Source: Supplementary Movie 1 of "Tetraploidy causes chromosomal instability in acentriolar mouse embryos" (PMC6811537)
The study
Mouse embryos have no centrioles until about the 64-cell stage and use acentriolar microtubule-organising centres (MTOCs). The authors make tetraploid embryos by transiently blocking cytokinesis at the 4-to-8-cell transition, then use live imaging to compare their divisions with those of diploid controls.

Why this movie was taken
It is the normal diploid reference, one dividing blastomere of an 8-cell embryo, for comparison with 4-cell binucleated embryos. Cyan is chromatin (H2B:RFP); grey is microtubules (SiR Tubulin, a live dye); magenta is CDK5RAP2:GFP, a marker of MTOCs, which the movie legend calls spindle poles. Single panel, a three-dimensional reconstruction from confocal imaging; parts of neighbouring cells may be in view. The text gives 3 min between acquisitions for these experiments. The printed clock is in minutes, with t=0' labelled nuclear envelope breakdown; the last frame is labelled anaphase, t=45'. No scale is given.

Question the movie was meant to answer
How are the MTOCs, microtubules and chromatin arranged during mitosis in a diploid blastomere, and how does this arrangement change over time?

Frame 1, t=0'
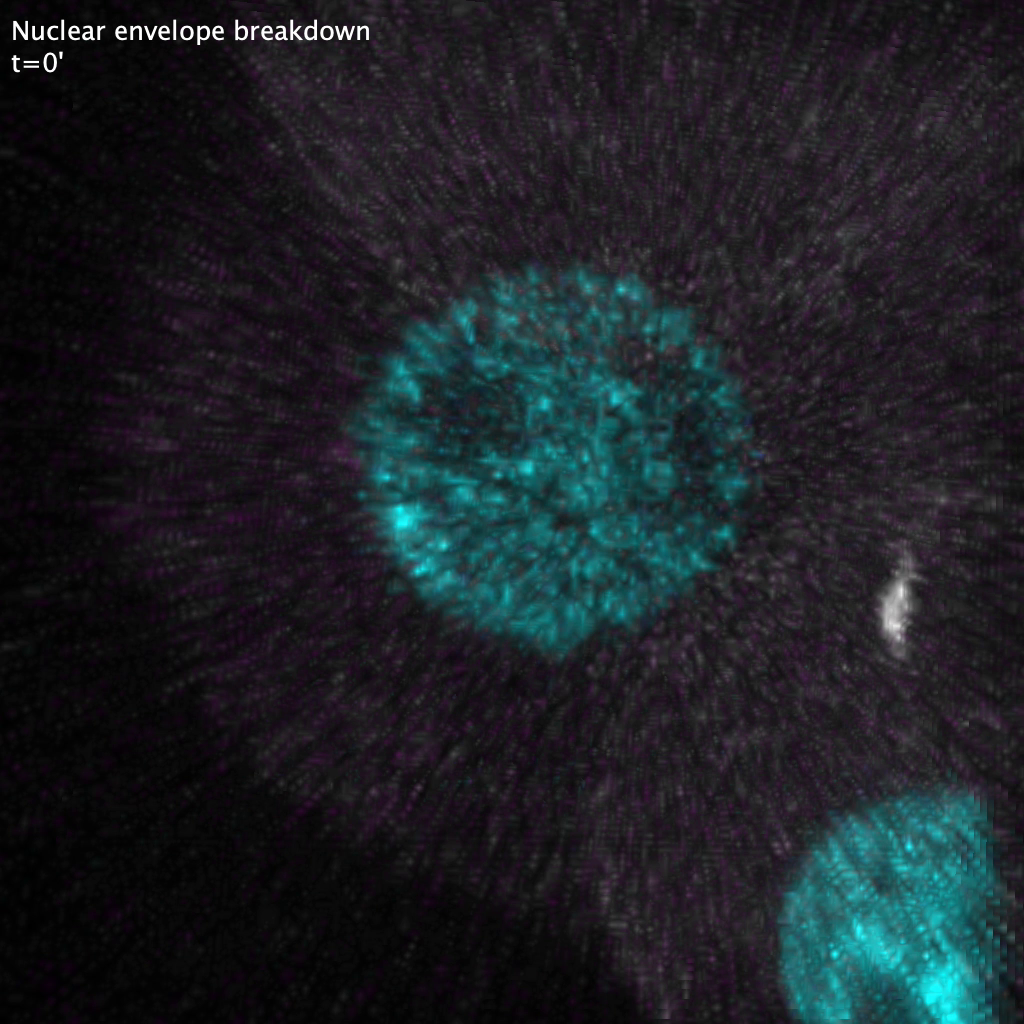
This 8-cell blastomere must build a bipolar spindle without centrioles. In acentriolar mouse cells, small MTOCs carrying CDK5RAP2, a pericentriolar scaffold protein that helps recruit γ-tubulin, nucleate microtubules alongside chromatin-driven nucleation. Motors and crosslinkers then sort these microtubules into two poles while kinetochores attach and the checkpoint delays anaphase. The movie asks how MTOCs, microtubules and chromosomes organise one another when the cell has a normal diploid set, as the baseline for tetraploid cells.

The cell is now at the prophase-to-prometaphase transition. Its chromatin has condensed into clumps but still fills a nucleus-shaped sphere, brightest in patches at the rim, so the chromosomes have not yet been gathered in. The darker pockets are probably former nucleolar sites. The envelope itself is unlabelled, so its breakdown rests on the printed label. No spindle has formed: tubulin is diffuse around the chromatin, and CDK5RAP2 is faint, with at most a weak patch at the nuclear edge and no defined poles. The fine radial streaks fill the whole view and are probably a rendering effect, not an aster. The short, dense microtubule bundle away from the nucleus is probably a bridge left from the previous division. The neighbour's smoother, rounded nucleus looks to be in interphase.

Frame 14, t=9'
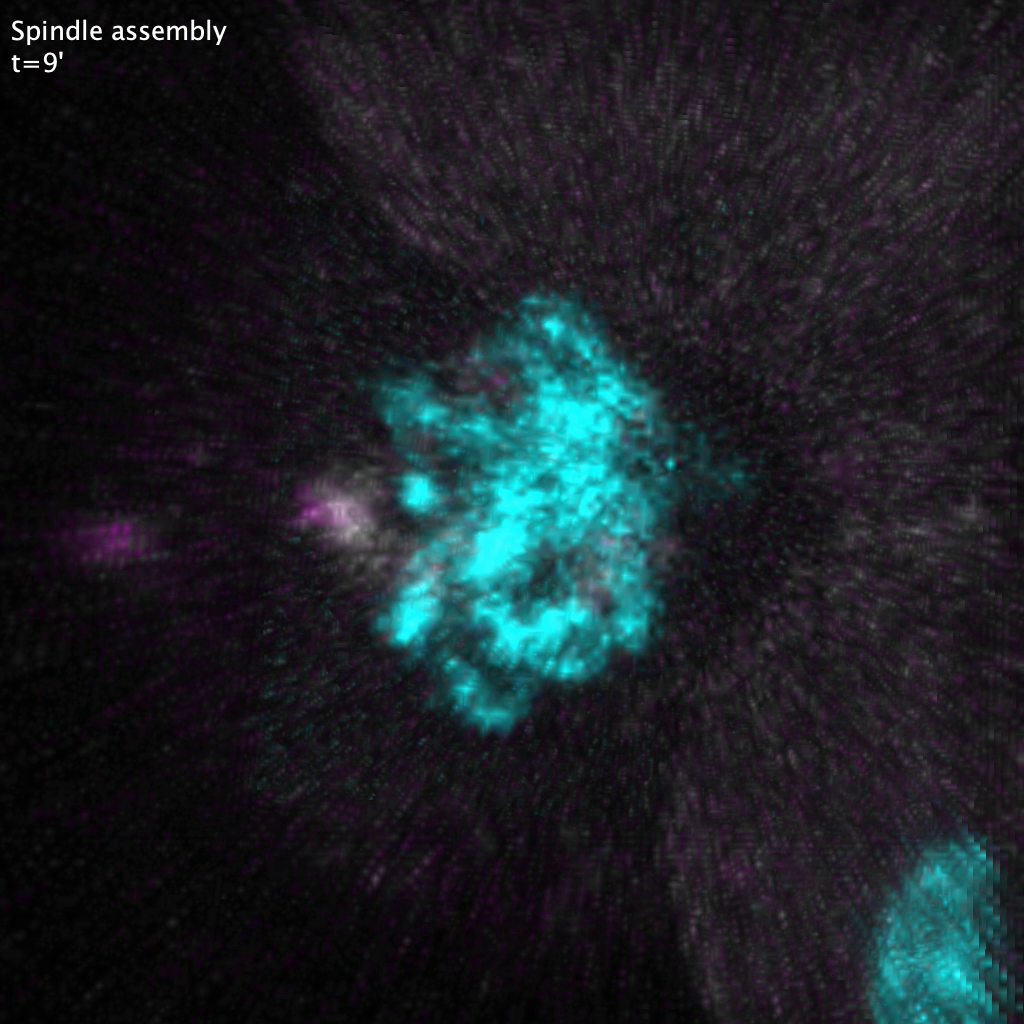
The blastomere has moved from condensing its chromosomes to starting spindle assembly, and it does so at several sites at once. Its chromatin kept a nucleus-shaped outline through 6' while thickening into separate clumps, then collapsed by 9' into a compact, uneven mass. That timing suggests the nuclear boundary gave way mainly between 6' and 9', so t=0' is better read as the onset of the breakdown phase.

CDK5RAP2 strengthened at the nuclear edge before the collapse, confirming the weak patch noted earlier as an MTOC. It now sits beside the brightest tuft of microtubules, facing the chromosomes, so this MTOC is probably nucleating or capturing them. Weaker microtubule patches also lie among the chromosomes: one on the MTOC side, one at the flank beside a faint CDK5RAP2 spot, and one on the far side with at most a trace of CDK5RAP2. This fits nucleation near chromatin working alongside the MTOCs. A second strong CDK5RAP2 focus lies farther out with only weak tubulin; two small foci were there at 6', so they may have merged. No opposite pole is visible yet.

The dense microtubule bundle has disappeared and tubulin has dimmed around the chromosomes but hardly in the neighbours, consistent with interphase microtubules disassembling and freeing tubulin for the spindle.

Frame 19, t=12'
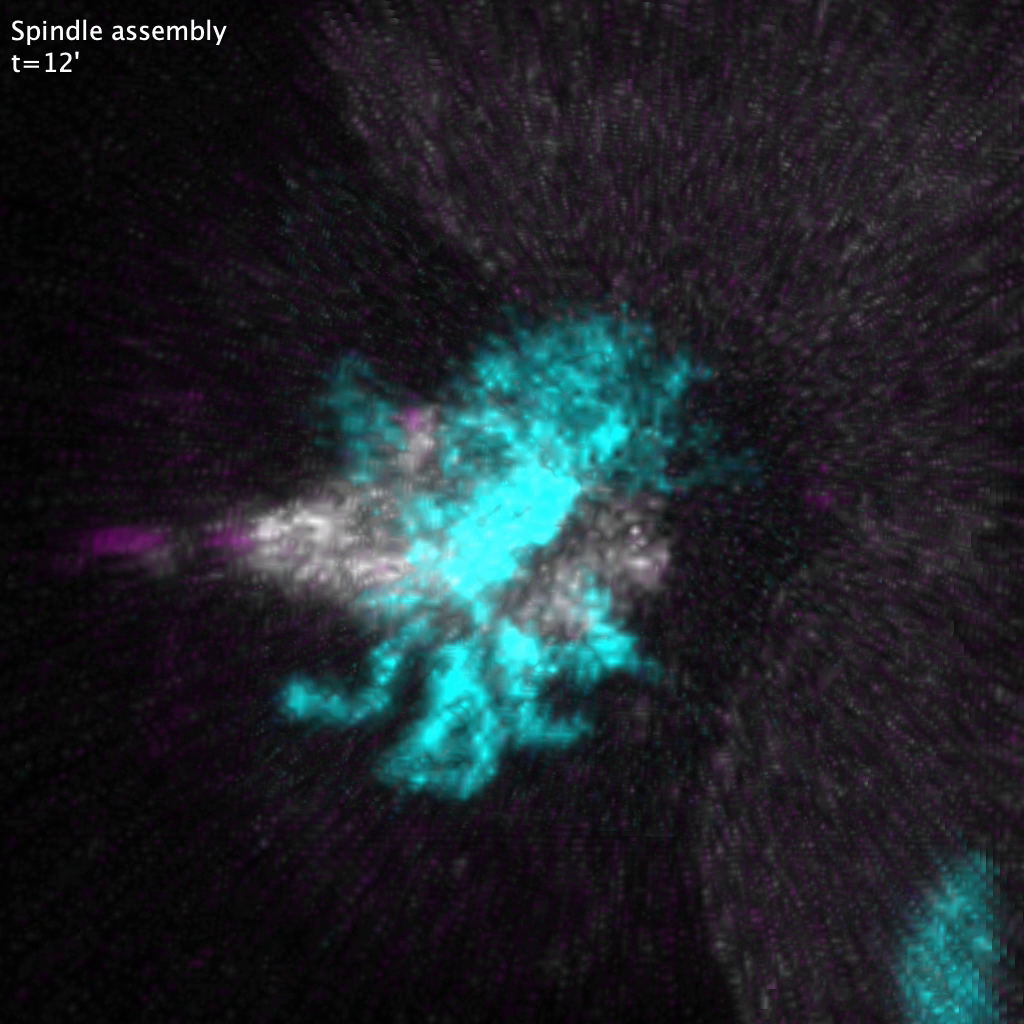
Within three minutes the blastomere has built a rough, lopsided bipolar spindle. Microtubules now form a dense cone from the MTOC into the chromatin, and a second, broader array lies across the chromosomes where the far-side microtubule patch appeared at 9'. This array has no clear CDK5RAP2 focus on its end; a faint patch of CDK5RAP2 lies well beyond it, with no visible microtubule link. That asymmetry suggests nucleation near chromatin contributes strongly to the second half, with its pole still to be focused, though weak or out-of-view MTOCs are possible.

The inner MTOC has moved away from the chromosomes toward the outer one, roughly halving the gap, and faint tubulin now links them. Growing or sliding microtubules probably push it outward, while minus-end-directed motors could gather the two into one pole. A third, smaller CDK5RAP2 focus with its own microtubule tuft lies off the main axis, and a fainter one lies farther out beside the MTOC-rich pole, so MTOC clustering is incomplete.

Chromosomes are congressing: many pack into a dense band between the arrays, while others splay outside. Mouse chromosomes are telocentric, so these projections may be trailing arms whose centromeres are already held in the spindle.

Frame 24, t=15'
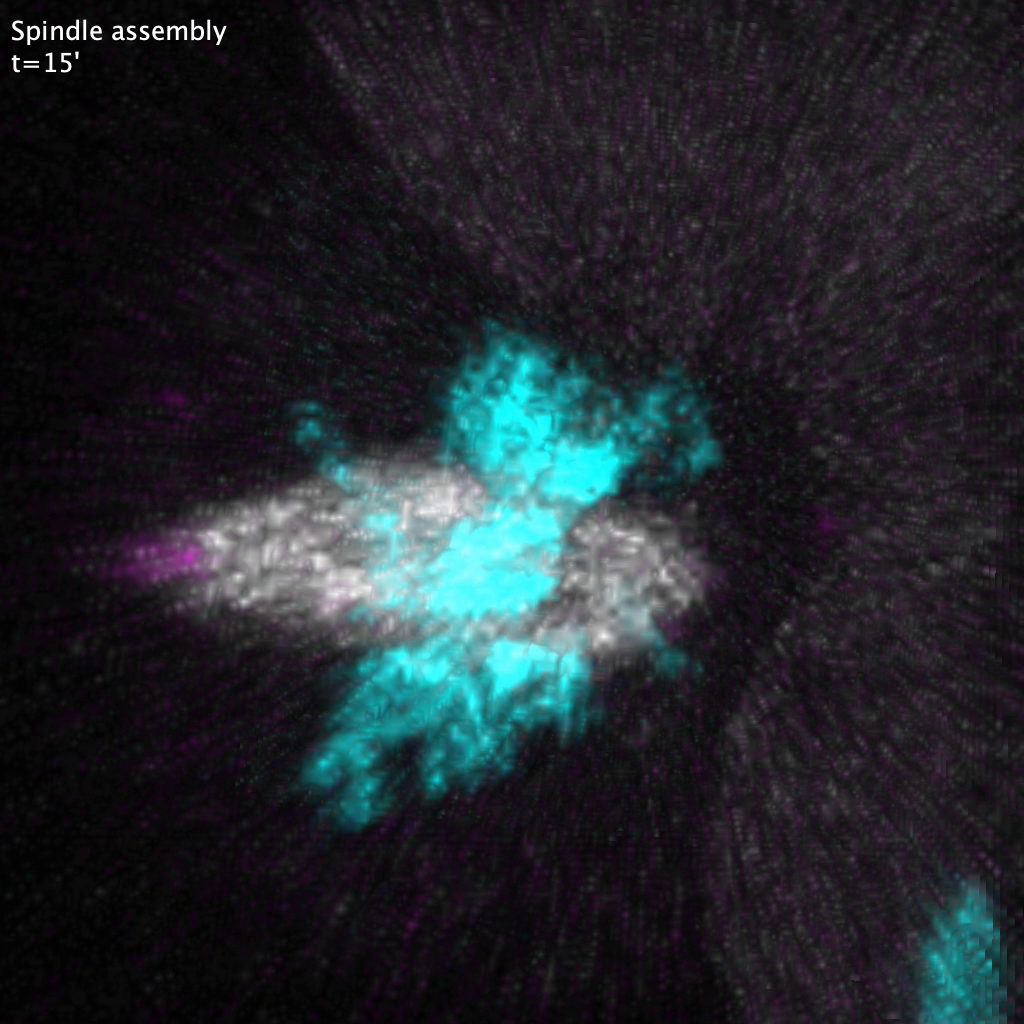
The blastomere is consolidating its rough microtubule arrays into one longer bipolar spindle, which has gained roughly a fifth in length in three minutes. Most of that gain is at the better-marked end, where the microtubules have extended outward while the two CDK5RAP2 foci have become a single elongated focus seated on their tip. This supports the earlier idea of MTOC gathering, probably by dynein and other minus-end-directed motors. The third MTOC's separate tuft is gone, and the spindle is fuller on that side, so its microtubules were probably drawn in; the fate of its CDK5RAP2 is unclear. Another small focus persists off the spindle near the marked pole.

The opposite half has thickened and extended a little but ends in a broad, rounded face with at most a CDK5RAP2 haze. The faint patch beyond it persists, still detached, though the growing spindle has narrowed the gap. Microtubule mass there is increasing without a matching MTOC on its tip, consistent with chromatin-driven and microtubule-dependent nucleation, though weak or hidden MTOCs remain possible.

Chromosomes are gathering into a band across the spindle, and the most extended arm is no longer distinct. A small piece still lags toward the MTOC-rich pole, so congression is incomplete.

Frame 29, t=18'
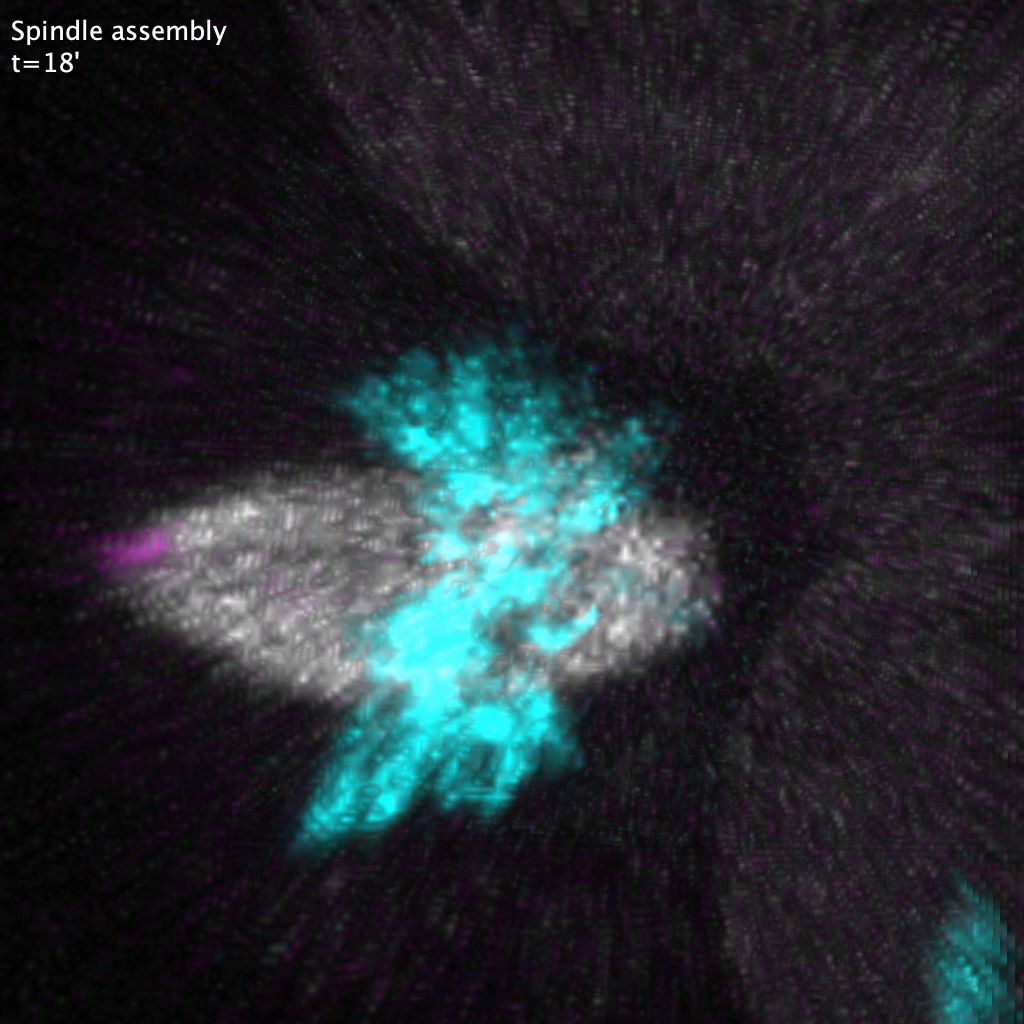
The blastomere has turned its rough spindle into a broader, more coherent structure while bringing its chromosomes toward the middle. The half ending in the MTOC has filled out from a narrow cone into a wide, tapering half-spindle and lengthened slightly, with CDK5RAP2 now a compact cap at its tip. New microtubules are probably being added and crosslinked into the array, while minus-end motors hold the tip together.

The piece of chromatin that lagged toward this pole is no longer separate, and the chromosomes form a more continuous, though tilted and ragged, band. This fits continuing congression, probably by kinetochore pulling and chromokinesin pushing. Arms still project on both sides, and the plate is not yet tight.

The other half is still short and blunt, without a distinct CDK5RAP2 focus, so bipolarity has persisted despite unequal visible MTOC material. Spindle tilt could foreshorten this half or hide its pole, so its true length and MTOC content remain uncertain.

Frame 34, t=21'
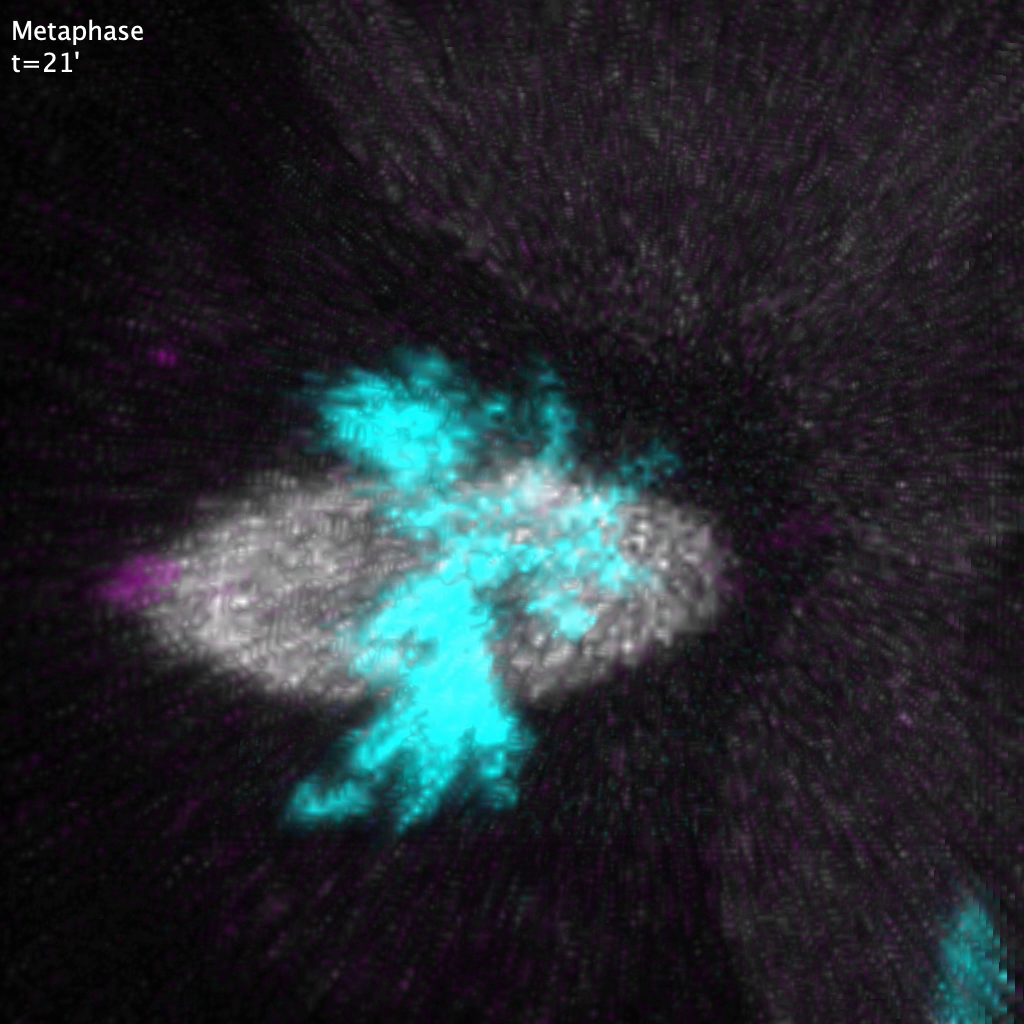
The blastomere has evened out its two half-spindles while the chromosomes keep congressing. Overall spindle length has barely changed, but the chromosome band has shifted toward the MTOC-rich pole and now lies close to the middle, exposing a fuller microtubule array on the other side. Balanced kinetochore pulling and arm-pushing forces probably moved the band, although a change in spindle tilt could contribute.

Much of the chromatin has packed into a denser, narrower plate. Some still spreads over the opposite half-spindle, and arms project beyond its sides, so the printed "Metaphase" label marks a plate that is still untidy. Chromosomes lying in front of the spindle could exaggerate this scatter.

CDK5RAP2 at the marked pole is spread into a broader cap, but its amount and the width of the microtubule tip have hardly changed, so the pole is holding its MTOC material without becoming tighter. The faint patch beyond the other end is still there and closer to the tip, possibly a weak opposing MTOC, but not clearly joined to microtubules. The small focus off the spindle near the marked pole remains apart, so not all MTOC material has been gathered in.

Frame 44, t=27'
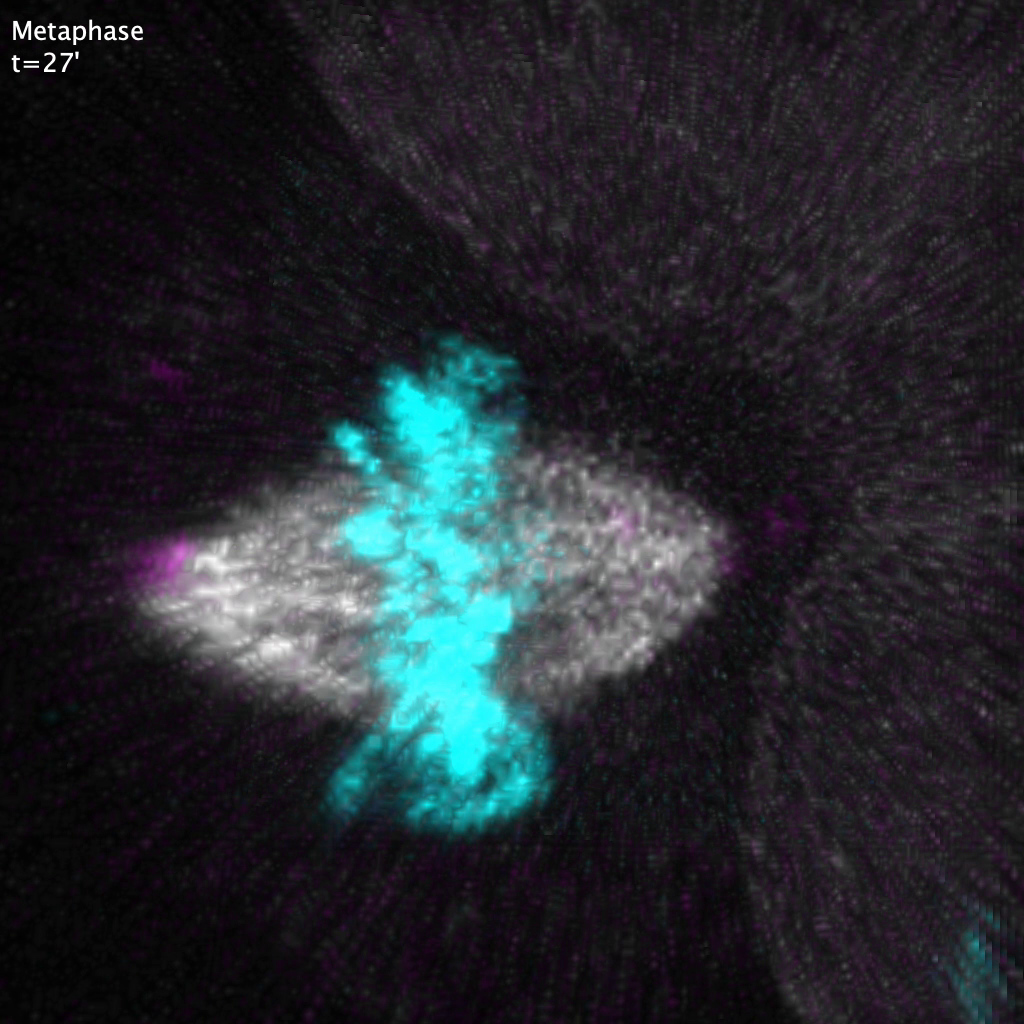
The blastomere has drawn its scattered chromosomes into a proper metaphase plate, roughly midway between the poles. By 24' the chromatin spread over the less-marked half-spindle had largely pulled back, while a piece still reached toward the MTOC-rich pole; by 27' that piece too is no longer distinct. The remaining arms bend outside the spindle, as expected if centromeres are held while arms trail. Spindle length barely changed, so chromosome movement within a near-steady spindle explains this better than elongation, though rotation about its long axis could sharpen the plate's appearance.

The MTOC-rich half now shows bright strands converging on a narrower tip and a more compact CDK5RAP2 cap, probably bundled kinetochore fibres and tighter pole focusing. The other half is still broad-ended, but CDK5RAP2 has begun to build up around it between 24' and 27': a small focus lies inside this half-spindle, another marks its tip, and the detached patch beyond has brightened. That patch has recurred near the same place since 12', making a weak MTOC there more plausible, still without a visible microtubule link. Sister chromatids have not visibly separated.

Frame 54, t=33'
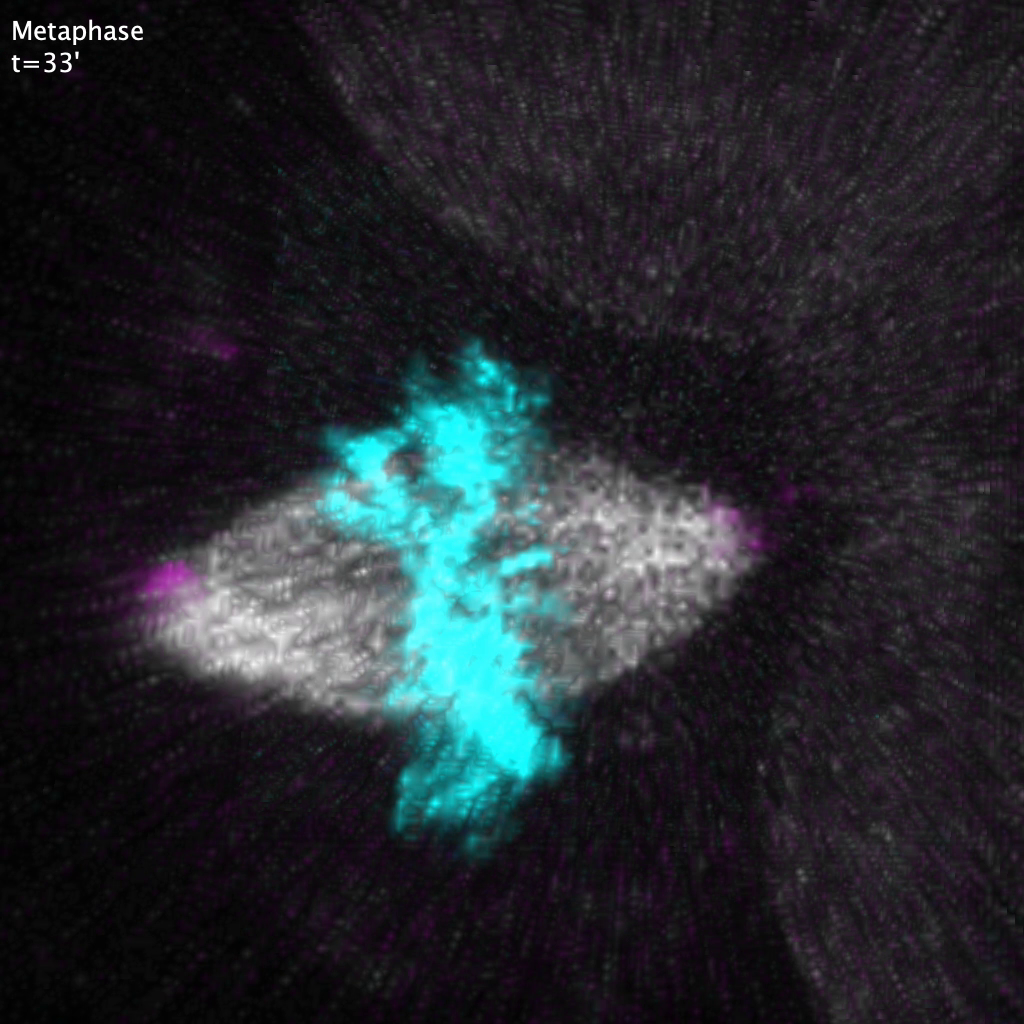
The blastomere is holding in metaphase while it loads more MTOC material onto its second pole. CDK5RAP2 has gathered into a distinct cap on the previously weak end, roughly twice the signal of 27' and now sitting on the microtubules, and that half-spindle tapers more sharply. The focus that lay inside this half-spindle at 27' is no longer there: by 30' similar signal was close to the tip, and it may have joined the cap by 33'. This suggests poleward transport, probably by dynein, although drifting in from out of view is possible. The fainter patch beyond the tip persists, so it does not account simply for the whole cap, and the first pole still carries more than twice as much CDK5RAP2. Bipolarity therefore came before clear MTOC marking of both poles.

The spindle has lengthened only slightly and its axis has tilted by a few degrees, carrying the plate with it. The plate remains ragged: a lobe bulges toward the first pole and a thin piece points toward the other, perhaps arms or chromosomes oscillating. Sister sets have not separated, consistent with anaphase still being restrained. The off-spindle CDK5RAP2 focus persists, so MTOC clustering remains incomplete.

